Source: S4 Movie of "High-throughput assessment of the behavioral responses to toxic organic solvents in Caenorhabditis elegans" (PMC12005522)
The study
The author soaks young adult C. elegans in buffer containing one of 30 organic solvents (alcohols, ketones, ethers, acetate esters, cellosolves), moves them to an agar plate without food, films them and measures speed, immobility, body length and posture with tracking software.

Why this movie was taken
It is a representative example from the posture measurements. Worms, apparently wild type (the caption gives no strain), were soaked for 15 min in 2% 2-butanone, a ketone, then transferred to agar and filmed. It is plain stereomicroscope imaging with no fluorescent marker; the worms are the dark, curved bodies. Original recordings were at 30 frames per second for about 1 min; playback speed is not stated. No clock or scale bar is visible in the two frames seen; an adult is about 1 mm long. The first and last frames seem to show different groups of worms, so the file may join more than one clip, perhaps including unexposed worms; this is unsure.

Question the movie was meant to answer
What posture do the worms take while crawling after this exposure, and does the size of their body bends differ from that of unexposed worms?

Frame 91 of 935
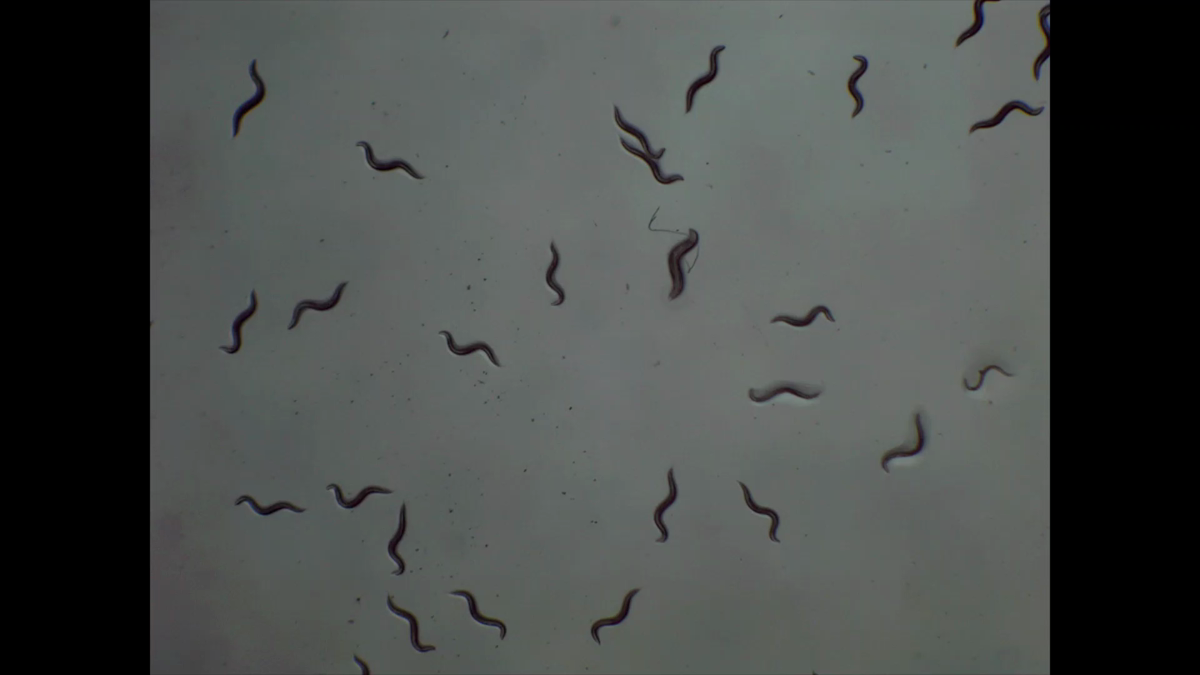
Each worm's crawling system is a bending wave: four strips of body-wall muscle pull on a pressurised, cuticle-bound body lying on its side on agar. From other work, cholinergic motor neurons contract one side while driving GABAergic neurons that relax the opposite side, and stretch-sensitive coupling passes each bend from head to tail during forward crawling. Bend depth therefore reports the balance of excitation, inhibition and proprioceptive feedback, plus muscle strength. 2-Butanone at low doses is an attractive odour detected by AWC neurons; at 2% it probably enters membranes throughout the animal and disturbs channels and synapses. The experiment asks whether that changes the size of the bends.

The movie opens with a card reading "Control", so these two dozen or more adults have not met the ketone and set the baseline. Their neuromuscular system is holding alternating dorsal and ventral bends: nearly all form a shallow S of about one and a half waves, so each midbody bend occupies only about a third of the body and turns it through roughly 60 degrees. Many hook one end more sharply. None is clearly rod-straight or tightly coiled. The worms lie mostly apart, with one pair touching. A still frame cannot show whether these waves are travelling, and the card does not say how the controls were soaked.

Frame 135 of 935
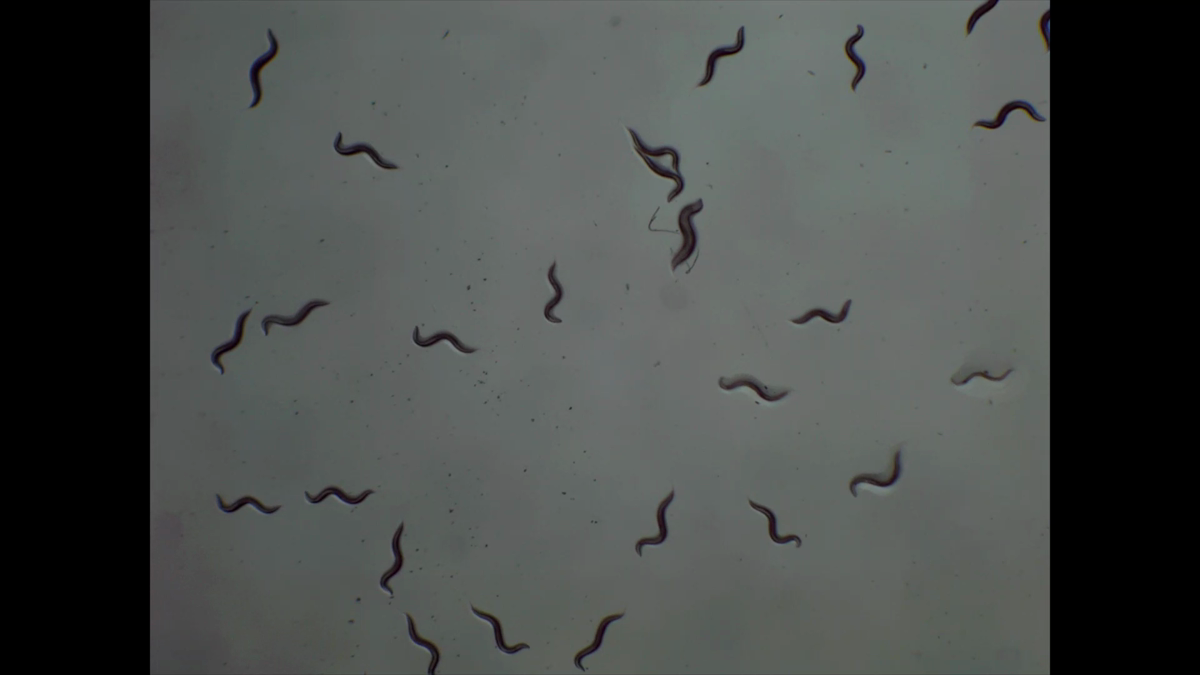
The motor circuit is now clearly driving forward crawling: nearly all worms advance along their own body axis by roughly a quarter to two-fifths of a body length, and the bends shift position along their bodies. The sharply hooked ends noted earlier mostly lead, so they are heads, swinging deeper than the midbody follows. The relay of bends toward the tail is therefore working, and the left-right alternation with it; B-type motor neurons, which drive forward crawling in other work, probably carry it. The adult at the right, with a strong midbody bend, reverses that curvature and nearly regains it, completing most of an undulation cycle.

Progress is uneven: the small, pale worm at the far right flattens its deep curve with little net advance. The touching pair stays in contact while moving. I would revise the contact count: the thick body beside them is probably two adults moving side by side.

No clear reversals occur. As these are the labelled controls, this steady forward run is the behaviour against which the solvent's effect has to be judged.

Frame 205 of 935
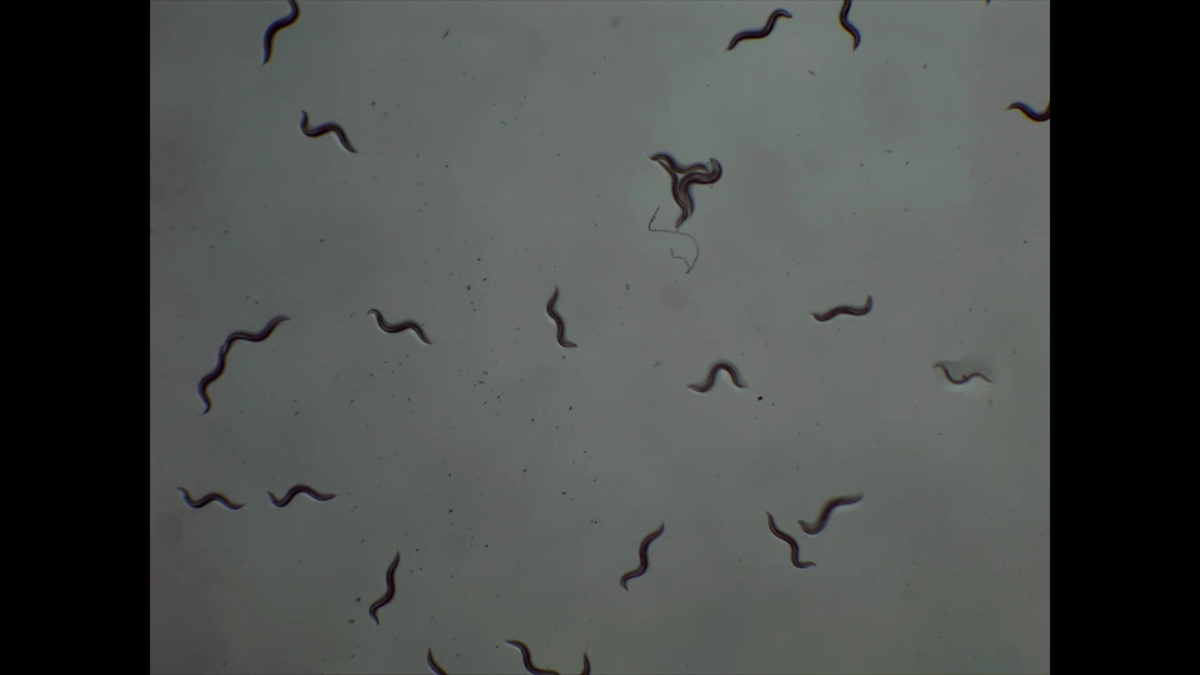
The crawling wave is converting each head bend into forward progress with little slip. In the central adult on the right side of the group, the head sweeps over to one side, the bend deepens into an arch, and the body then slides through it. The arch stays almost fixed on the agar but ends up at midbody. This is direct evidence that bends pass tailward, consistent with proprioceptive coupling, and that muscle force meets enough sideways grip. A neighbour swings its head across and back within about 70 frames while advancing about a third of a body length.

The thick body crawls headfirst into the touching pair, and its doubled outline there supports two adults side by side. Their front bends sharpen, probably partly from mechanical obstruction, so these worms are poor evidence for the control bend size. The pale worm now advances modestly, so it is slow rather than stalled.

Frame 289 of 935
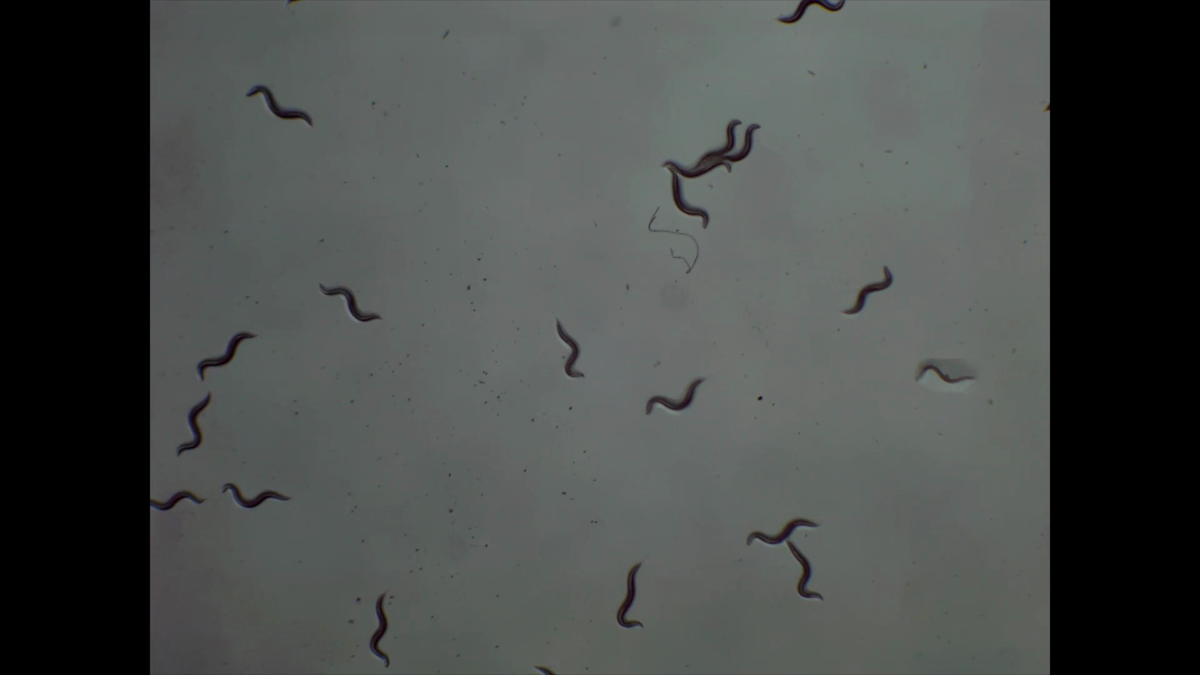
The motor circuit is sustaining forward runs, and the animals spread out: several adults leave the field, and no reversals appear. The central adult shows how fast the alternation runs. Its old arch passes to the tail as the body briefly flattens, the head turns to the other side, and the midbody changes side three times in these 84 frames, about one and a half cycles for roughly two-thirds of a body length. That is close to 50 frames per cycle. Across the freely crawling controls a cycle takes about 54 to 75 frames, so undulation rate varies between animals.

The cluster is loosening through the worms' own crawling. Two adults emerge side by side; their heads first point apart, then bend in parallel, probably because contact mechanically couples their waves. Another adult pulls away in the opposite direction, showing at least four worms there. Near the bottom, one adult crawls across another's tail and neither visibly reverses, although touch normally activates mechanosensory neurons. In these controls, such a contact evidently need not trigger backing.

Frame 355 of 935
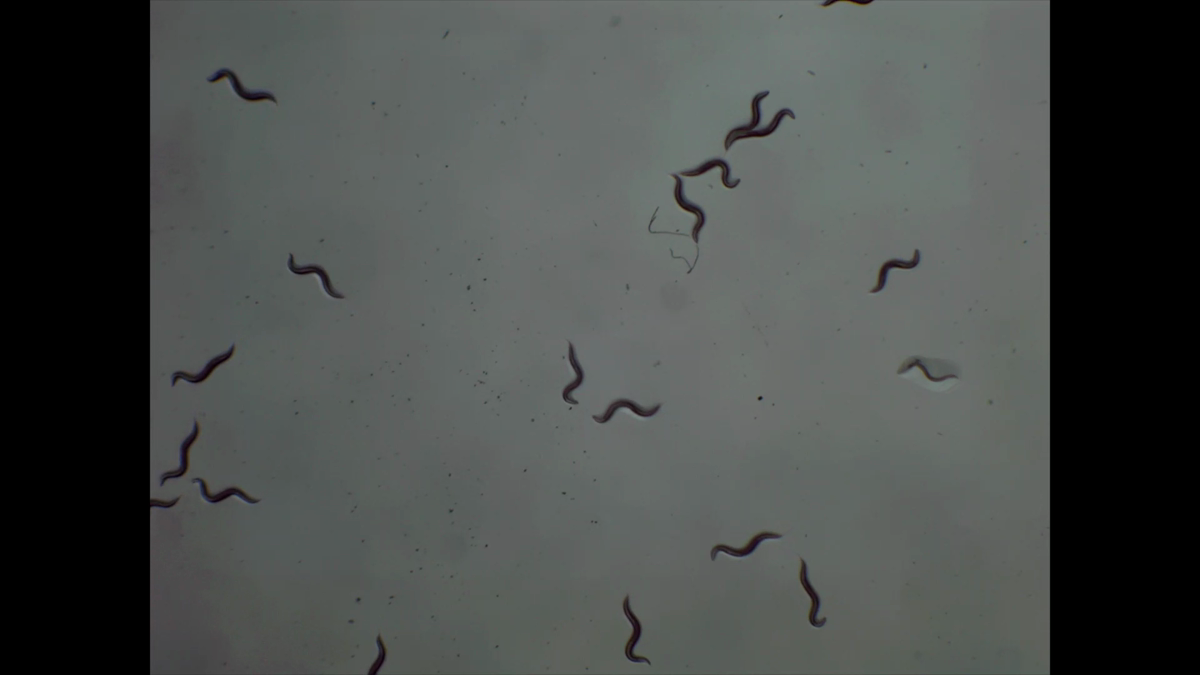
The motor circuits keep producing uninterrupted forward runs. The central adult's midbody changes side three times in these 66 frames, a little over one cycle, for roughly two-thirds of a body length, so each full wave carries it about half to two-thirds of its length. Around it, adults head mostly outward and several leave or near the field edge, probably dispersing from a shared release spot. From other work, worms off food reverse periodically, but this interval is too short for their absence to mean much.

The cluster breaks up unevenly. The side-by-side pair advances clear of the other two, and their bends stay parallel until their heads diverge while their tails remain pressed together. The two worms therefore still steer separately; contact, and probably capillary pull from the liquid film, couples their bodies. The worm freed behind them hooks its head deeply but advances little, so a deep bend does not guarantee thrust. The worms that crossed near the bottom separate without reversing.

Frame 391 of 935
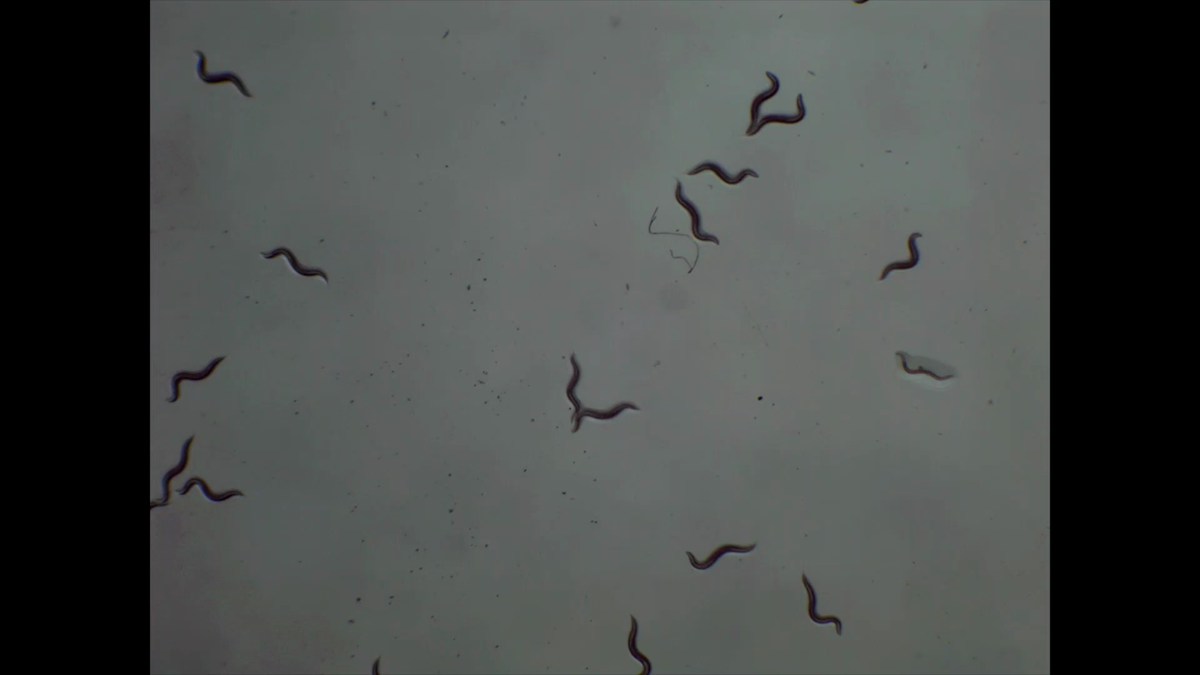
The motor circuits keep most adults in forward runs, advancing about a fifth to a third of a body length, and bends are again laid down by the head and inherited behind it. The worm freed from the cluster shows this best: its deep head hook stays nearly fixed on the agar while the head sweeps out past it, leaving a gentler S. That qualifies my last note, because the hook was the start of a travelling bend, with thrust delayed rather than absent. The pair ahead now touches only near the tails as each worm steers itself.

The two central adults meet head to head, and one crosses the other's front as both keep pushing forward. In other work, nose touch excites ASH and other sensory neurons that can trigger backing, but neither worm visibly backs. As these are controls, one slow, glancing contact without backing must be counted as ordinary behaviour.

The small pale worm swings its head but barely advances; the fluid film around it, which shifts with it, probably reduces its grip.

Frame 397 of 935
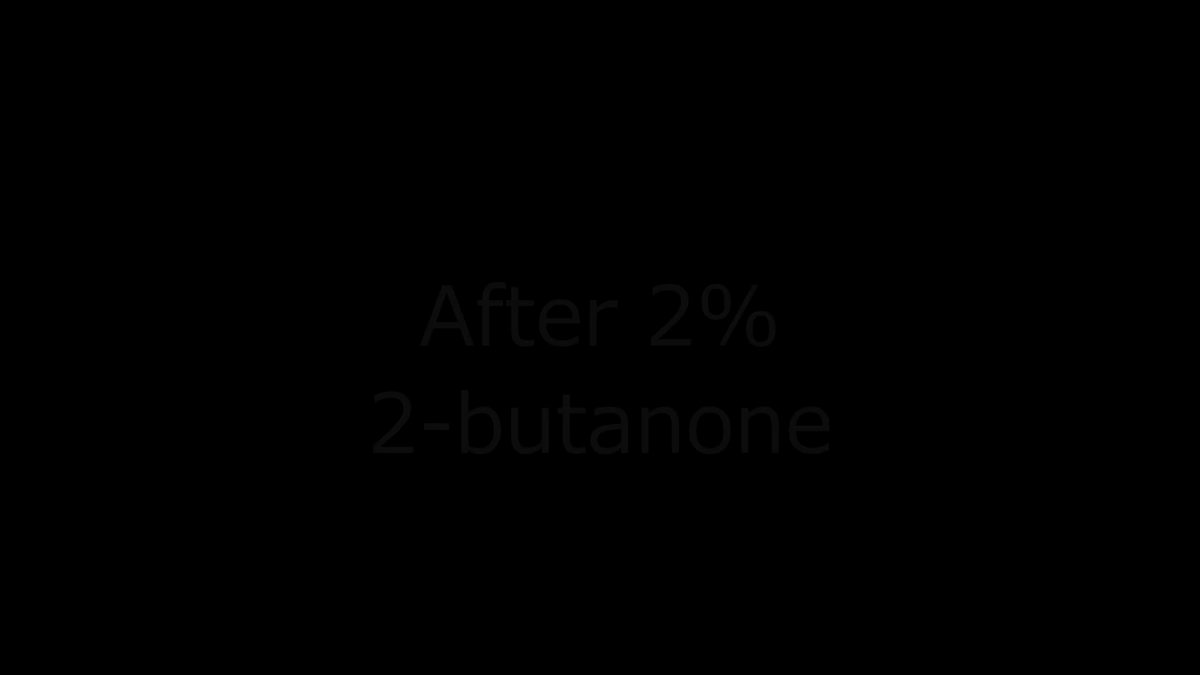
The worms are out of view here, so nothing new can be read about the motor circuit, but a card reading "After 2% 2-butanone" closes the control clip. The adults followed so far, labelled "Control" at the start, are the baseline: shallow S bends of about one and a half waves, tailward relay, a cycle of about 60 frames and steady forward runs that carry each worm a little under half a body length per cycle.

The next clip can test where the ketone acts. Deeper bends that still travel would suggest too much excitation or altered stretch feedback, with the rhythm intact. Shallow bends would suggest weakened muscle, reduced cholinergic drive or impaired cross-inhibition, and bends that fail to reach the tail would point to disrupted coupling along the body.

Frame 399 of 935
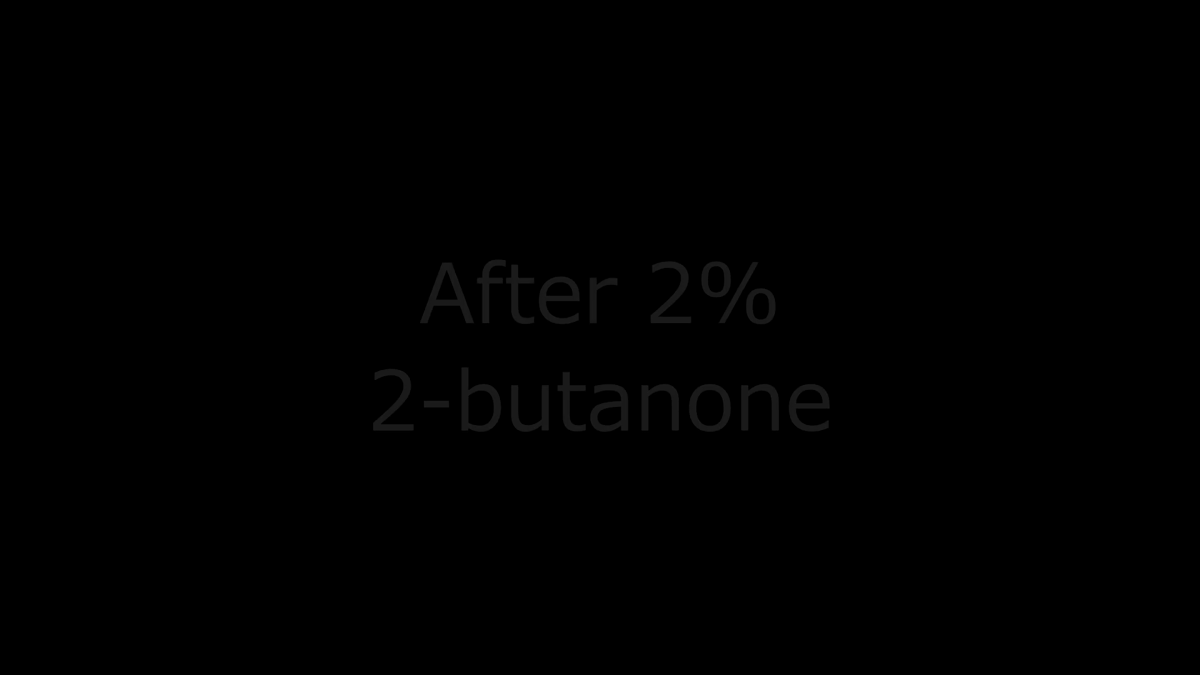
No worms are visible over these two frames, only the "After 2% 2-butanone" card coming in, so there is no new evidence about the motor circuit. The earlier adults were labelled "Control", but neither card says what they were soaked in.

That matters for the comparison ahead. If the controls were soaked in plain buffer for the same time, a change in bend depth could be attributed to the ketone; if they were not, 15 min in liquid could contribute, since in other work worms swim with a longer, faster wave than they crawl with (PMC4277086). The exposed worms will also be on solvent-free agar, where a small, volatile ketone probably starts leaving their tissues. Their posture would then reflect residual solvent plus any lasting effect on nerve or muscle, perhaps with partial recovery during the clip.

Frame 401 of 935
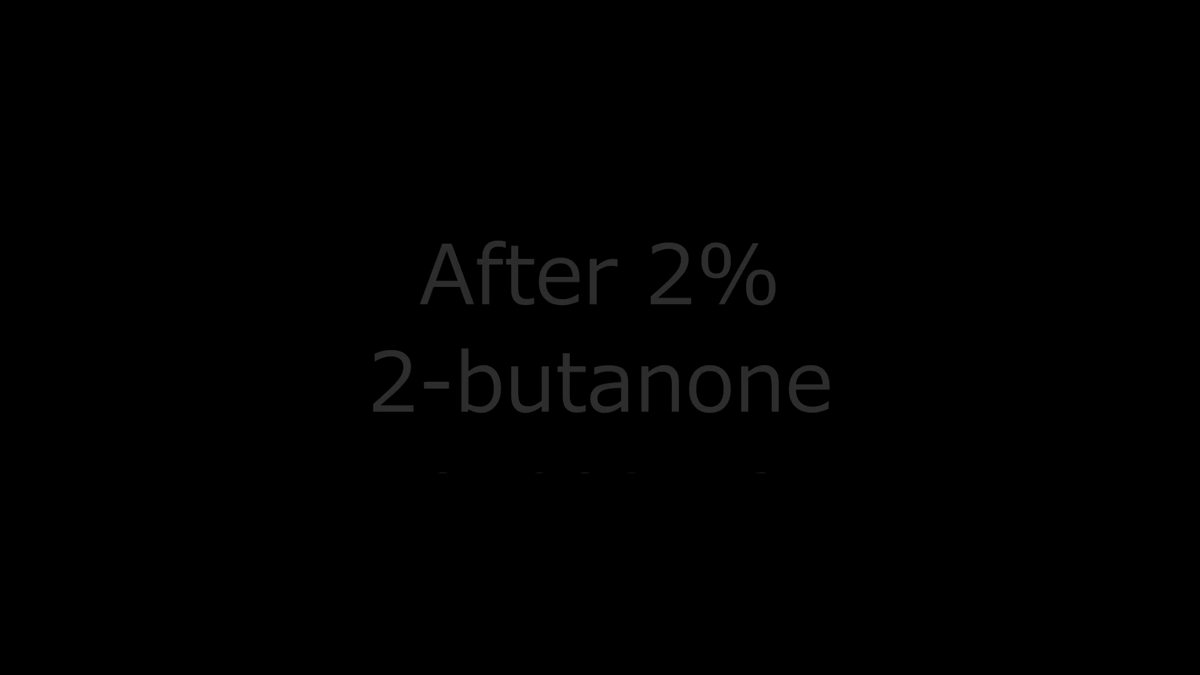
The worms remain out of view, so the motor circuit cannot be assessed. The "After 2% 2-butanone" card only brightens, and a further line starts to show beneath it that is not yet legible. It may give the exposure details, but I can't tell yet.

The card marks a break in the experiment rather than two frames of the worms' time. The next adults may be different individuals, so a change in bend depth should be judged across the group and not as one worm's response. The earlier worms also varied in speed and undulation rate, which makes a single deep or shallow bend weak evidence. A shift shared by most freely crawling adults, away from neighbours and fluid films, would point more convincingly to an altered balance of muscle excitation, inhibition and stretch feedback.

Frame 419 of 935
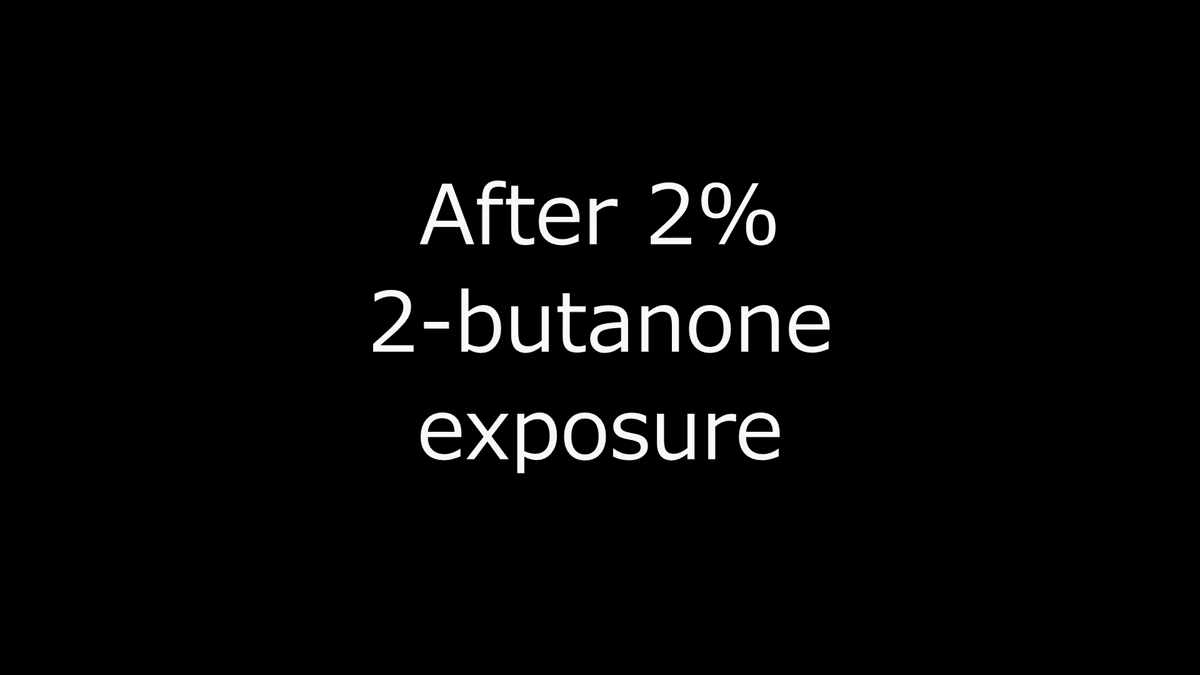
No worms are in view, so the motor circuit shows nothing new. The card now reads "After 2% 2-butanone exposure", which places the next adults after the soak but gives no delay or recovery time. It pairs with the opening "Control" card, so the movie is a direct before-and-after style comparison, although probably of different animals.

Inhibition and excitation make different predictions here. In other work, worms lacking GABA motor neuron function crawl forward with reduced undulation amplitude (PMC7986531), so losing cross-inhibition would more likely flatten the bends than deepen them. Deeper travelling bends would fit better with raised acetylcholine release, as in worms with overactive Gq or lost Go signalling in their neurons, or with altered stretch feedback. Posture alone could not separate these causes, and whether the ketone acts on any of them is untested here.

